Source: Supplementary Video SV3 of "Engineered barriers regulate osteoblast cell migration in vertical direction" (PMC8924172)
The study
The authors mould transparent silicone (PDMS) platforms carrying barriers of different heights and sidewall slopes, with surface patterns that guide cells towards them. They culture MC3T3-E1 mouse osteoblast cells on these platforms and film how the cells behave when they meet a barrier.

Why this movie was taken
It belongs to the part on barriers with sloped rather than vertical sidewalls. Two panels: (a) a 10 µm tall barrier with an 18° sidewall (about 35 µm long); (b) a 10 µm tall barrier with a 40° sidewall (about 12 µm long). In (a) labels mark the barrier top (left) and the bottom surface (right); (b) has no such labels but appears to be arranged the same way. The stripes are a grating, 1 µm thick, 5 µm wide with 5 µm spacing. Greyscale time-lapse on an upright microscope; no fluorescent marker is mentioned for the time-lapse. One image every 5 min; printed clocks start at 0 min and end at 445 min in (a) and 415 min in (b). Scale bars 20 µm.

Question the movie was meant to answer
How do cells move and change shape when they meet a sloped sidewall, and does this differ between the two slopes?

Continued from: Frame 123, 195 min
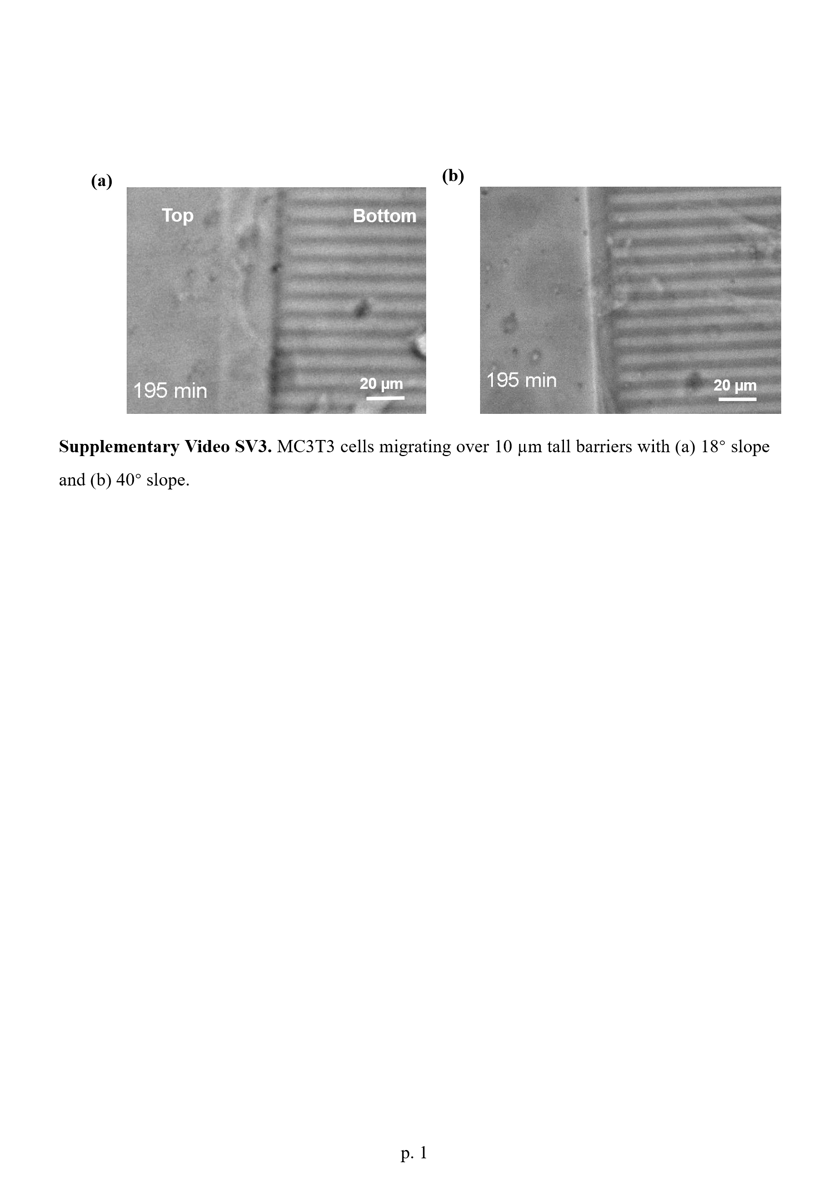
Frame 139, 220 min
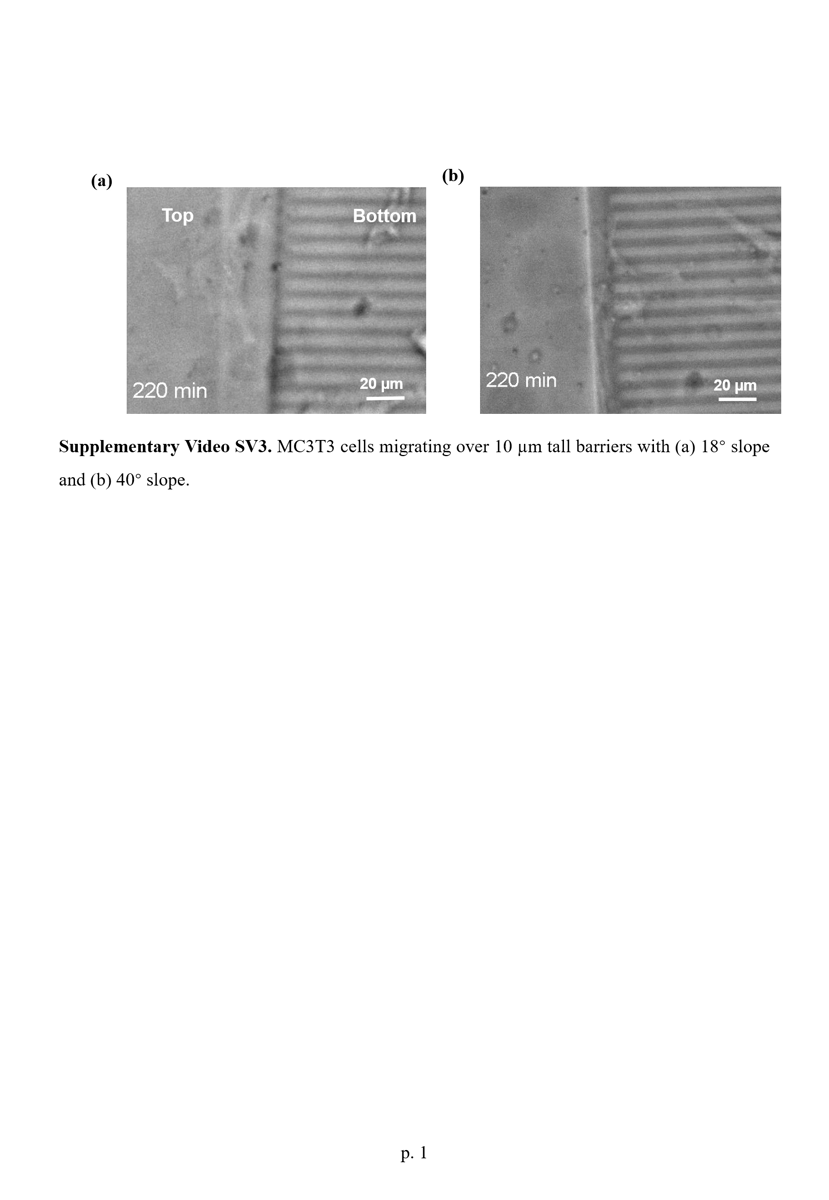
The osteoblast on the 18° ramp now extends its front well over the convex bend. By about 210 min the prongs merge into an angular, thin-edged lamella, which by 220 min reaches roughly 35 µm onto the top, while the granular body remains a spindle along the incline. Its front probably has firm adhesions on the flat surface, with the bulkier body still to follow.

On the 40° side, the osteoblast lets go of the top by 200 min and shifts its granular bulk to the foot and adjoining ridges. From there it anchors by several arms: a forked one along the concave corner and lower sidewall, one about 25 µm out along the ridges, and shorter ones at its rear, with concave margins between them that suggest tension. It has not crossed. The daughter lying along the ridges draws its tip back about 10 µm between 200 and 210 min; nothing shows the two cells touching, so a response to the neighbour is only a guess.

Over the grating below the 18° ramp, an elongated, refractile body appears at the foot at 200 min and travels obliquely across the ridges, about 100 µm in 20 min. At some 5 µm/min and with little change of shape, this is much faster than osteoblast crawling, about 0.5 µm/min on gratings (PMC13413221); a loosely attached or drifting cell is likelier.

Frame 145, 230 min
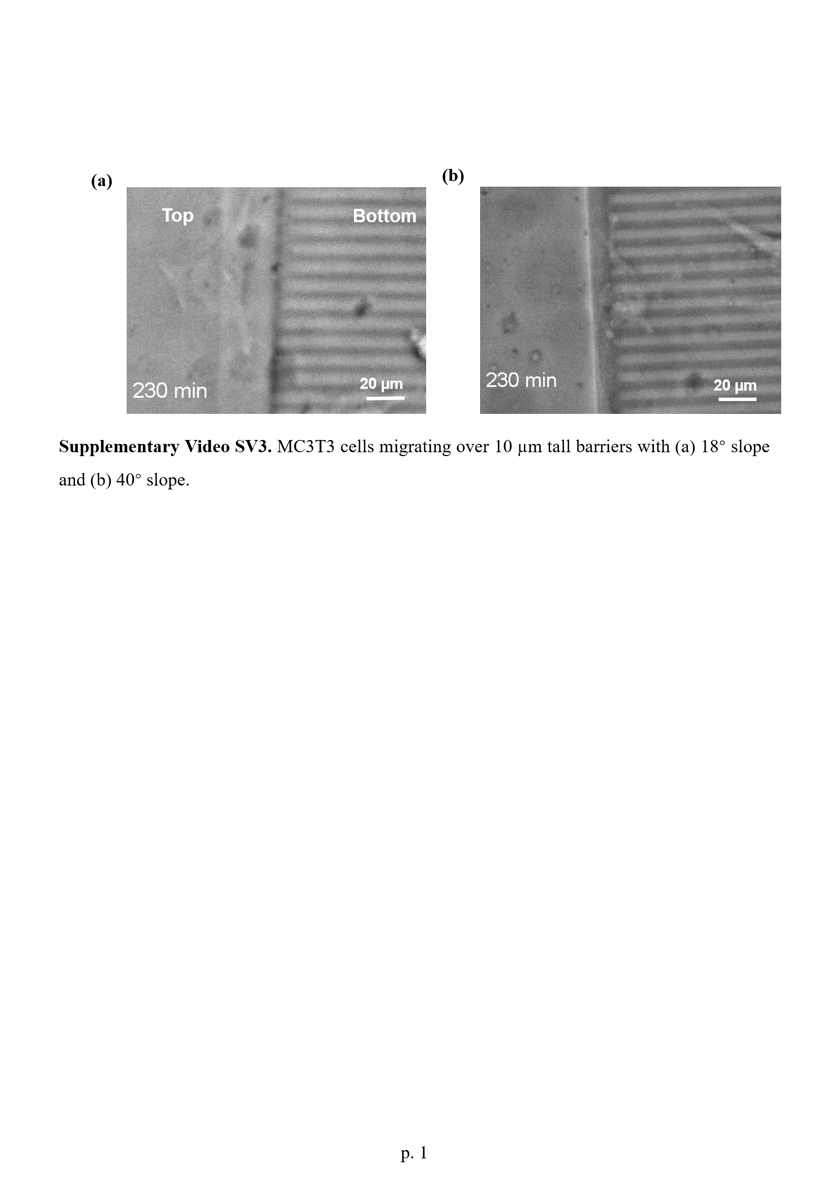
The osteoblast on the 40° slope stays anchored at the foot instead of renewing its climb. Its granular bulk is compact, centred on the concave corner and first ridges, and its arms persist: the forked one along the corner, one still about 25 µm out along the ridges, and two short ones at the rear. Bright ends on the rear arms look like small ruffles or retraction points. With so many anchorages sharing the load, no one direction wins, which probably explains why the body hardly moves. No front is evident on top.

On the 18° ramp, the cell keeps its foothold about 35 µm past the convex bend, and its granular cytoplasm now lies right against that bend. The upper anchorage is steady and the body seems to be drawing up to it.

The upper daughter's margins draw together into a thicker, tapering process oblique to the ridges, consistent with contraction along its long axis. The fast-moving body over the grating below the 18° ramp leaves the field between 225 and 230 min, consistent with drift.

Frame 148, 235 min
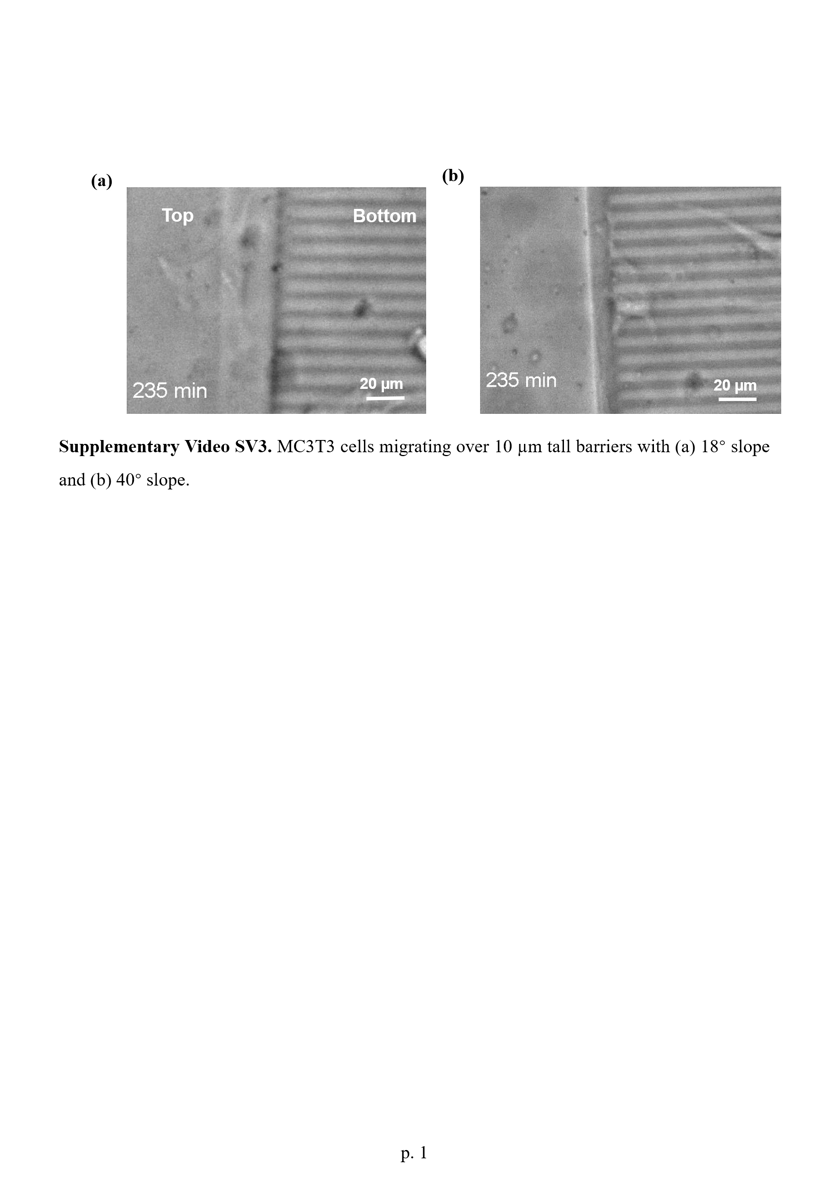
The osteoblast on the 40° slope changes little in these five minutes. Its granular bulk stays on the ridges beside the concave corner, held by the same arms: a forked one along the corner, a bright-ended one along the ridges and two short ones behind, with smooth concave margins between them. Such an outline suggests that myosin tension is balanced across several adhesions. Rounding before division is unlikely while the cell is still pinned out in this way. Fine strands also run along the sidewall toward the second cell, so the two may still be in contact. No front is evident on top.

On the 18° ramp, the cell holds its angular lamella about 35 µm past the convex bend, and its granular cytoplasm stays at the bend's inner side. The upper anchorage is steady, but the body has yet to cross.

The upper daughter's tapering process is sharper, still oblique to the ridges, and its tip hardly moves, consistent with sustained tension.

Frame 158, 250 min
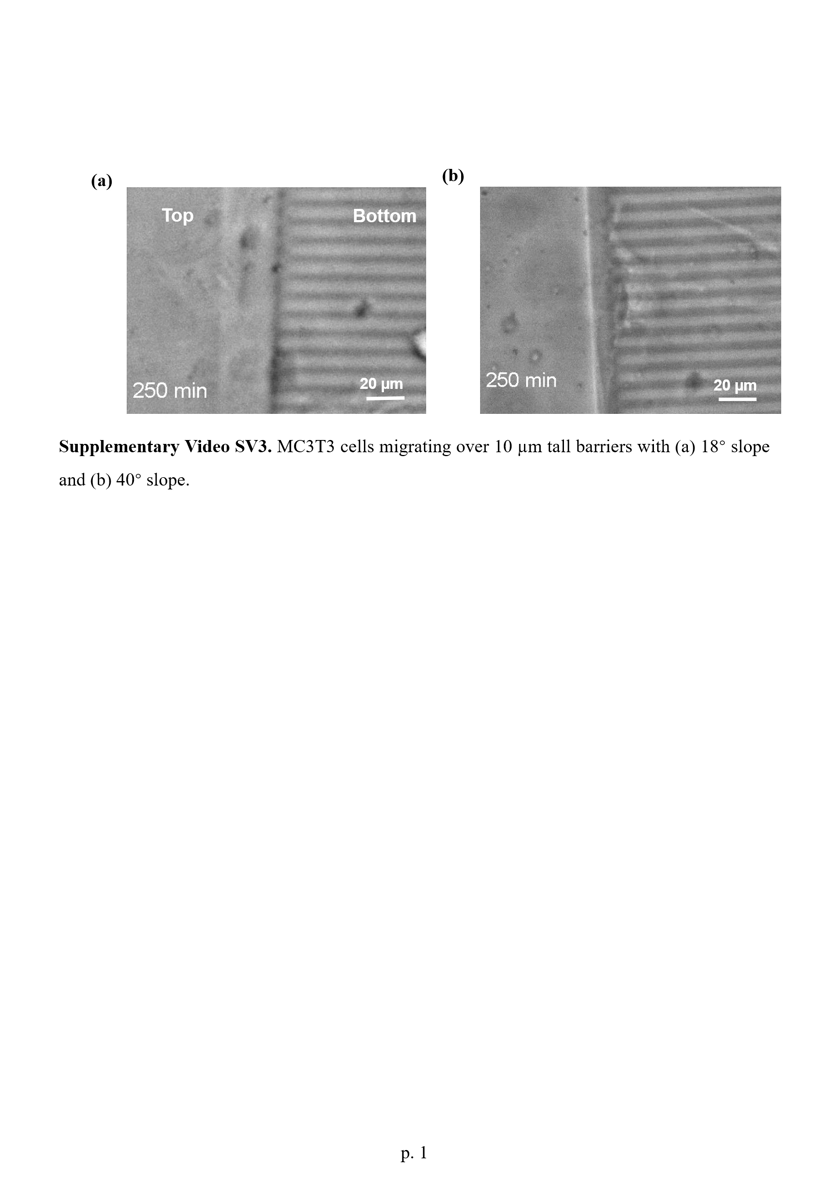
The osteoblast on the 40° slope moves its body off the concave corner and stretches out on the grating alongside it. From 240 min a gap opens between its granular bulk and the foot, and by 250 min the body lies almost parallel to the barrier, about 40 µm long, tied to the corner by a tapered upper end and a short lower one. A fine process from that tapered end climbs the sidewall to the rim at 240-250 min. Probably the adhesions along the middle of the corner failed while those at the two ends held, so myosin could swing the bulk outward. The cell has thus backed away in bulk while keeping a thin line up the slope.

On the 18° ramp, the cell advances. Its leading margin straightens obliquely and reaches about 40 µm past the convex bend by 250 min, and by 245-250 min its granular cytoplasm is passing over that bend. The bulky part has begun to follow the front rather than lag on the incline.

The upper daughter's thick process narrows to a thin, straight line, still oblique to the ridges, and its tip draws back slightly.

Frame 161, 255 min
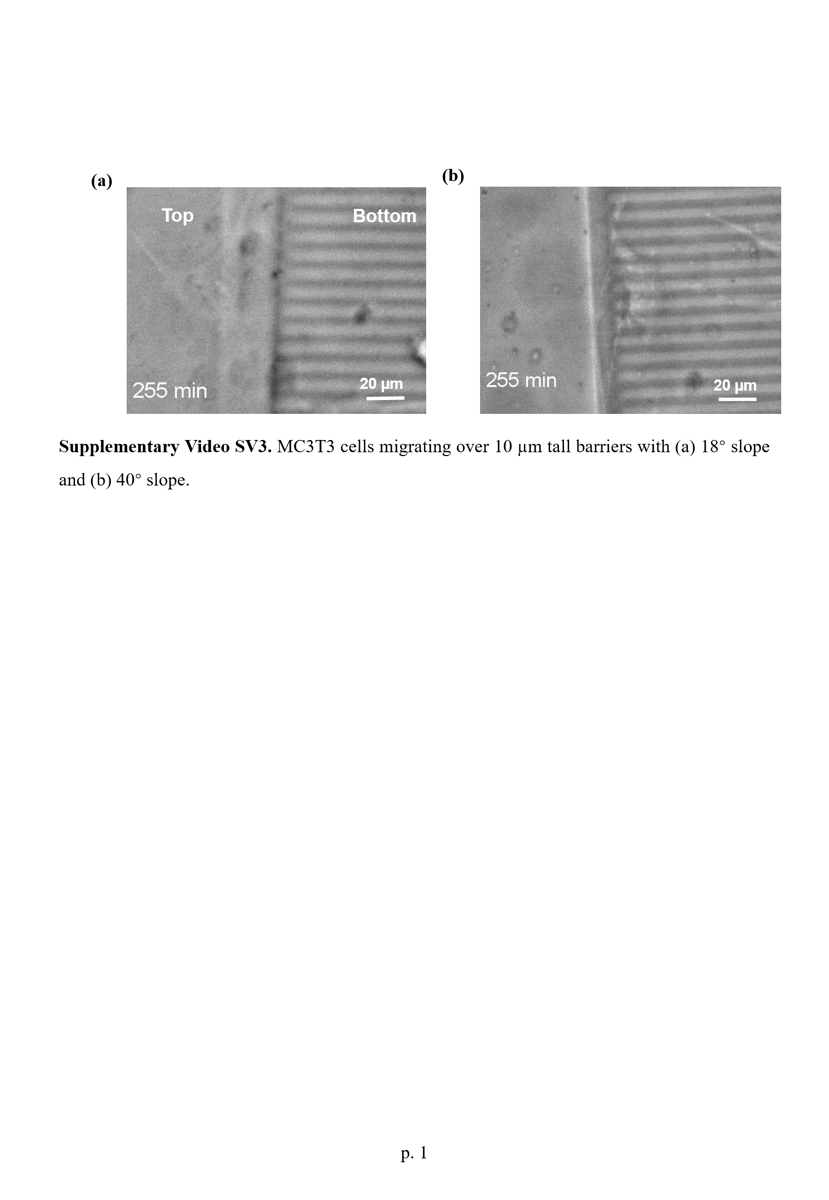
The osteoblast on the 18° ramp carries its front farther onto the top. A thin, straight margin now runs obliquely about 45-50 µm past the convex bend, and granular cytoplasm straddles the bend while a thinning spindle remains on the incline. The straight edge suggests a lamella held taut between distant adhesions, and the granules show that the body is starting to follow.

On the 40° side, the cell reaches past the rim again with a very thin thread. The fine process that climbs the sidewall bends at the rim and continues faintly about 15 µm onto the top, while the granular bulk stays on the ridges, separated from the foot by a gap. A thread this thin probably carries little traction, but it shows that the cell is still probing the upper surface from below.

The upper daughter's oblique process draws its tip back from the slope by roughly 10 µm, consistent with retraction.

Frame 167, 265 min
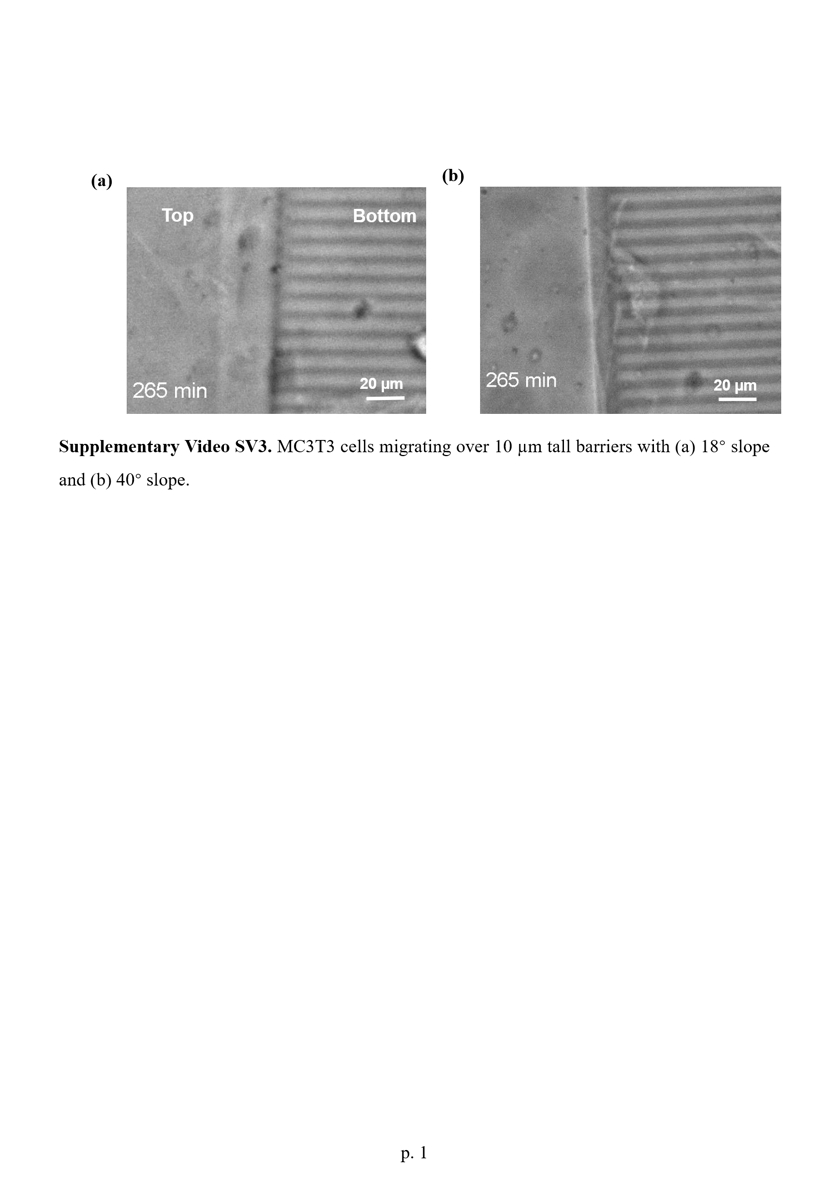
The osteoblast on the 40° slope keeps its bulk on the grating while its contact with the top grows. Its granular body sits beside the foot, separated from it by a gap, with a short tapering process at its lower end. At the upper end, the process over the sidewall thickens, and by 265 min a faint, thin lamella reaches about 20 µm past the rim. Probably the probing thread has found adhesion on top and actin is now broadening it, even though the body has not moved. A very thin front can therefore precede any visible commitment of the bulk.

On the 18° ramp, the cell's taut margin stays about 48 µm past the convex bend. Its granular cytoplasm moves a further 1-2 µm onto the top, and the part left on the incline keeps thinning, so passage of the bulk is slow but continuing.

The upper daughter continues to withdraw its oblique process, whose tip recedes about another 15 µm from the slope and leaves only a short, faint remnant.

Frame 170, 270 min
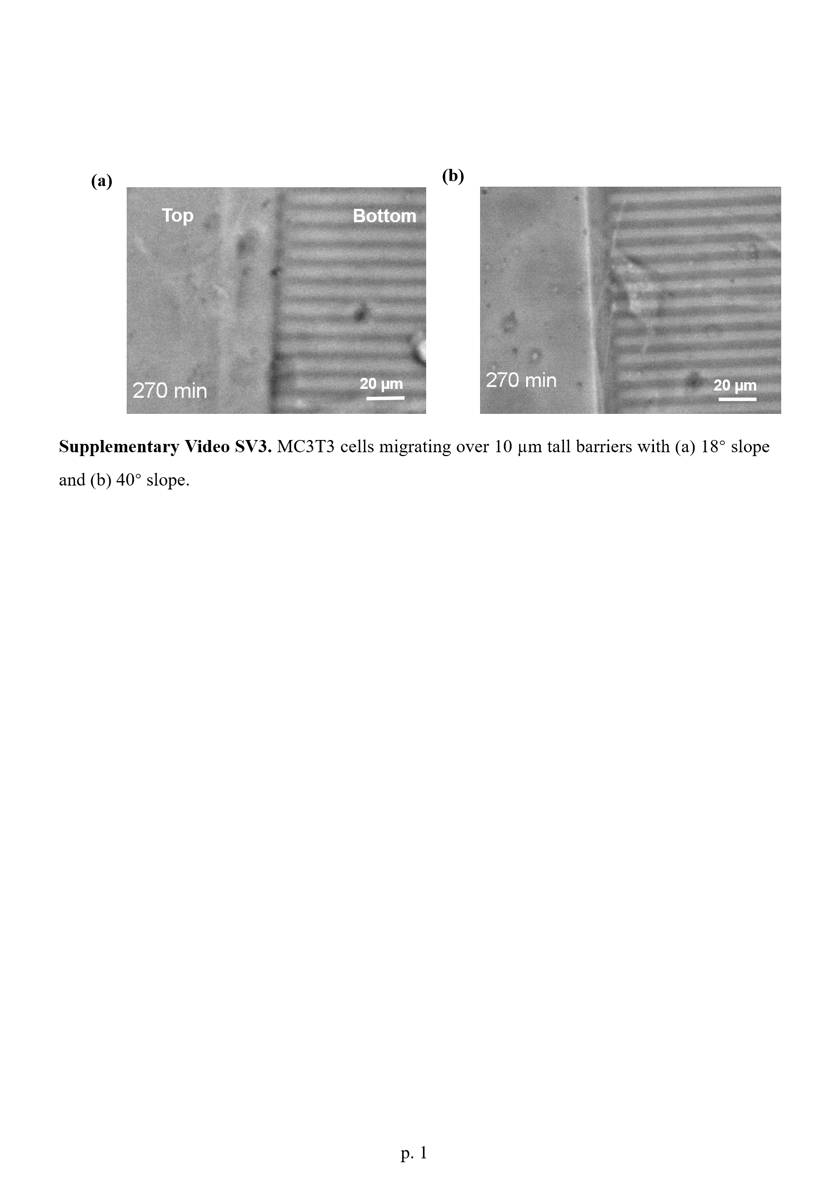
The osteoblast on the 40° slope strengthens its link to the top. Its body takes a triangular outline whose broad upper corner tapers over the sidewall, and the faint lamella beyond the rim persists, about 20 µm out and wider than five minutes ago. A second arm still runs along the concave corner, a fine process points from its lower end, and a gap still separates the bulk from the foot. Probably cytoplasm is starting to flow toward the upper anchorage while the corner and grating adhesions still hold. The cell now has real contact on top, but its bulk has not begun to cross.

On the 18° ramp, the cell's oblique margin is less even but stays in place, and granular cytoplasm is now 2-3 µm past the convex bend. Passage of the body continues, with no sign of withdrawal.

The upper daughter's remnant process is little changed, so its withdrawal has paused.

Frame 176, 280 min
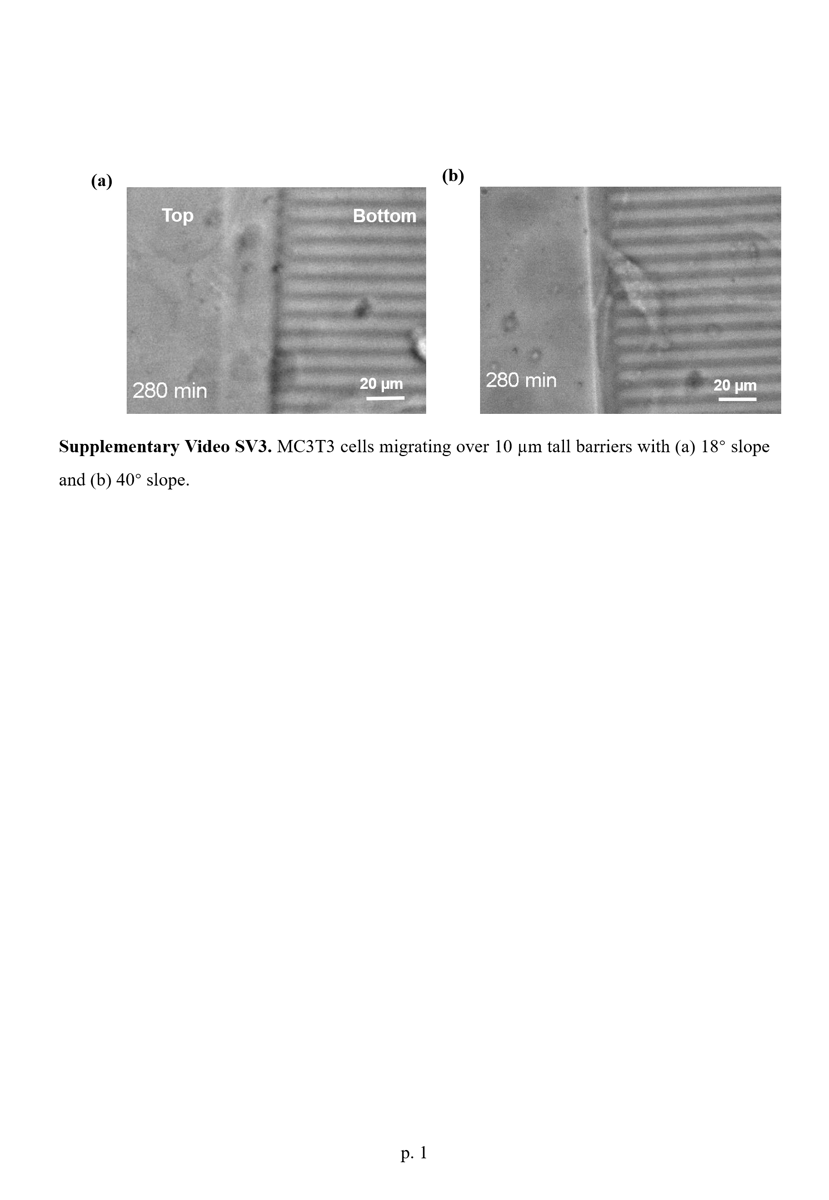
The osteoblast on the 40° slope polarises along an oblique axis, with a thin front already on top. Its body narrows by 275 min, and by 280 min it is a spindle about 60 µm long, one end tapering up the sidewall to the rim and the other spread in a small foot on the grating. A low-contrast lamella persists roughly 20 µm past the rim. The arm along the concave corner thins to a fine line, so the cell probably released those corner adhesions while myosin bundled its actin between the two end anchorages. This is its clearest renewed reach up the slope since it returned to the foot, although the granular bulk stays on the ridges. Fine strands left on the sidewall run toward the second cell and may be retraction fibres or its own extensions.

On the 18° ramp, the cell continues to transfer its body: granular cytoplasm is about 4 µm past the convex bend, the margin facing the incline's upper side draws into a smooth concave arc, and the remnant on the ramp is slender. Its front now reaches the edge of view. The daughter's remnant process shows no clear change.

